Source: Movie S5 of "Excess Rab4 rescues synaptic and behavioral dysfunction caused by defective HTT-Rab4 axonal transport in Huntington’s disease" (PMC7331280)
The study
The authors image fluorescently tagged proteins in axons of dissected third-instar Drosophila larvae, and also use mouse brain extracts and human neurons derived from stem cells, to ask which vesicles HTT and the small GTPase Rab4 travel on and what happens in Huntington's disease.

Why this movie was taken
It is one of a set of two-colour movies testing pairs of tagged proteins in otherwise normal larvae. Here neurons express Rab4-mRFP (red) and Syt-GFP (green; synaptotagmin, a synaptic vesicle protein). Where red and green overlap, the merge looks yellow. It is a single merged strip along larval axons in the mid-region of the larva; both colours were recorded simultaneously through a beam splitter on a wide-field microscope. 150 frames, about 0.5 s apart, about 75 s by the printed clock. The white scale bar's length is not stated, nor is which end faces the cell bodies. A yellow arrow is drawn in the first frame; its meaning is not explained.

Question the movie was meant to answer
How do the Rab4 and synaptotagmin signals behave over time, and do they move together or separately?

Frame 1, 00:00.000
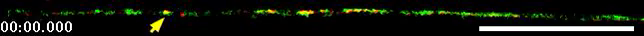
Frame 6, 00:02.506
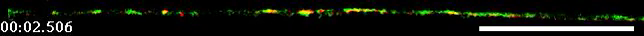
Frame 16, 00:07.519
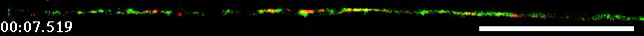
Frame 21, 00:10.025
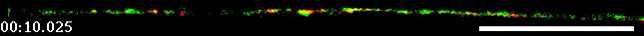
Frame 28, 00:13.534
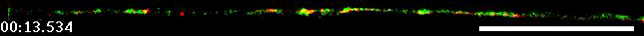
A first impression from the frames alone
The arrowed carrier shuttles between two fixed sites, and its starting place stays marked by faint cargo while it is away. Seen: the carrier is deepest in the patch at nearly the same place at about 38-45 s and again at about 61 s. Its final run slows and stops almost exactly where it began. While it is away, weak synaptotagmin, sometimes with Rab4 (clearest near 25-28 s), keeps appearing at that starting place through most sampled frames. The notes treat the end position as a near coincidence. Inference: both ends may be anchored sites, such as microtubule ends, a stationary organelle or a local membrane pool, where motors disengage or reverse. The two sites lie roughly a fifth of the scale bar apart. This would explain bounded shuttling better than a random tug-of-war. One carrier cannot establish a site.

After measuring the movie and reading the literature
Reversing axonal carrier meets two stationary synaptotagmin patches
A Rab4/synaptotagmin carrier in one fly larval axon bundle reverses several times, and only 3 of its 6 turns or stops fall within two stationary patches (1.9 expected by chance), so shuttling between two fixed sites is not shown.

What could not be tested comes first: no microtubule-end or organelle marker was imaged, and only one carrier visits both places. The one test that could be run, whether stops prefer the two places, was not significant.

The arrowed carrier, red for Rab4 and green for synaptotagmin, zigzags in a fly larval nerve. It starts at 165.5 pixels, turns at 143.6, 149.0, 135.4, 158.3 and 134.8, and is at 168.4 when the film ends. The first reader is right that its two deepest visits to the synaptotagmin patch agree within a pixel and that its last run slows to a rest about 3 pixels from its start. That rest lasts only 3.5 s before the film stops.

The faint mark at the starting place is real. At about 168 pixels a stationary spot with both labels is detectable in 95-97% of 110 frames with the carrier away. Places the carrier and a green particle left after long rests are dark, so it is not an afterglow. Its Rab4 signal doubles near frame 45 while the carrier is 20 pixels away. It could belong to the same axon or a neighbour.

The shuttle is not shown. Three of six turns or stops lie in the patch or the spot, against 1.9 expected when the zones are moved (P=0.24). Two rightward reversals, at 149 and 158, fall short of the spot. Three carriers' stops are no closer to static patches than chance (4 of 13 vs 2.2, P=0.14). In Movie S7 a carrier reverses six times where no patch is visible.

Some measurements lean the other way. The longest rests, at 144-146 pixels, touch the edge of the patch; with a wider zone, 75% of slow frames fall inside (P=0.09). Simulated random runs reproduce both coincidences in only 0.5%, though these were picked after seeing the track, and the red carrier alone gives P=0.044, partly from its own resting place. I first thought a small green particle passed through the spot; it runs 2-3 pixels higher and proves nothing.

I conclude ordinary stop-and-go transport beside stationary cargo (about 65%), with slowing at patches possible (about 20%) and true anchored end sites less likely (about 10%). In worms, synaptic vesicle precursors pause at habitual sites taken as microtubule ends (PMC7873188), which needed many vesicles per site.

The paper already plots this carrier and both static bands in Fig. 2b, to show co-migration; the text I read does not discuss return or stationary sites. What is left is one anecdote.

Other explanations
1. The carrier slows or rests against stationary patches (crowding or weak binding), without directed shuttling: about 20%. For: rests at 144-146 px touch the patch; two deepest turns inside it; end on the spot; slow frames 75% in the wider zone (P=0.09). Against: 149 and 158 px reversals have no patch; at frames 119-121 the carrier runs at about 5 px/frame through 145 px.
2. Two anchored stop/reversal sites (microtubule ends, stationary organelle, local membrane pool) that bound the shuttle: about 10%. For: repeat of the deepest turn within 0.6 px; return to the spot; a green particle also enters the patch near frame 100 and seems to stay (tracking confounded there). Against: 3 of 6 stops elsewhere; no landmark imaged.
3. Afterglow, codec ghost or bleed of the carrier at its starting place: under 2%. Against: other vacated places dark; red brightens with the carrier 20 px away.
4. Faint signal is unrelated: passing cargo alone is excluded by 95-97% occupancy at a fixed x; a patch in a neighbouring axon or slightly out of focus is not excluded.

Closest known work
PMC7331280 (opened): source; plots this track and both static bands (Fig. 2b), no site claim.
PMC7873188 (opened, passages), the nearest known: C. elegans synaptic vesicle precursors pause at recurring positions taken as microtubule ends, and some reverse there; about 73% traverse such sites against about 90% at random places. Same: recurring pause positions of synaptic cargo. Differs: at least 10 traversing and 5 pausing vesicles per site and random-place controls; sites with vesicles already stalled were left out, whereas here the sites are stalled cargo. Left as new: only the anecdote of one Rab4/Syt carrier ending on a stationary patch.
PMC12772503 (opened, passages): fly motor axons hold static and moving dense core vesicles; no test of stops at static cargo.
PMC10662051 (abstract only): vesicles with dynein and kinesin-3 run, pause and reverse without regulators.
PMC6823667 (abstract only): review of crowding and axonal cargo.
PMC2908741 (abstract only): vesicles exchanged between terminals.

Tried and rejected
Ghost at the starting place (vacated places are dark). Repeated frames (none). Bleaching (real in green; explains fading, not the spot). Stop/patch association by shift, with peaks and with zones (P=0.09-0.37). Run-order shuffle (4/36). Random-run simulation (0.5%, post hoc). Small green particle as a test of the spot: rejected, because it runs 2-3 px higher; its line is above the time-shuffled null in rows 3-8 (14.9 vs 95% limit 11.1) but not in rows 4-10 or 8-14. S4 and S7 tracked; S2, S6, S9 viewed only.

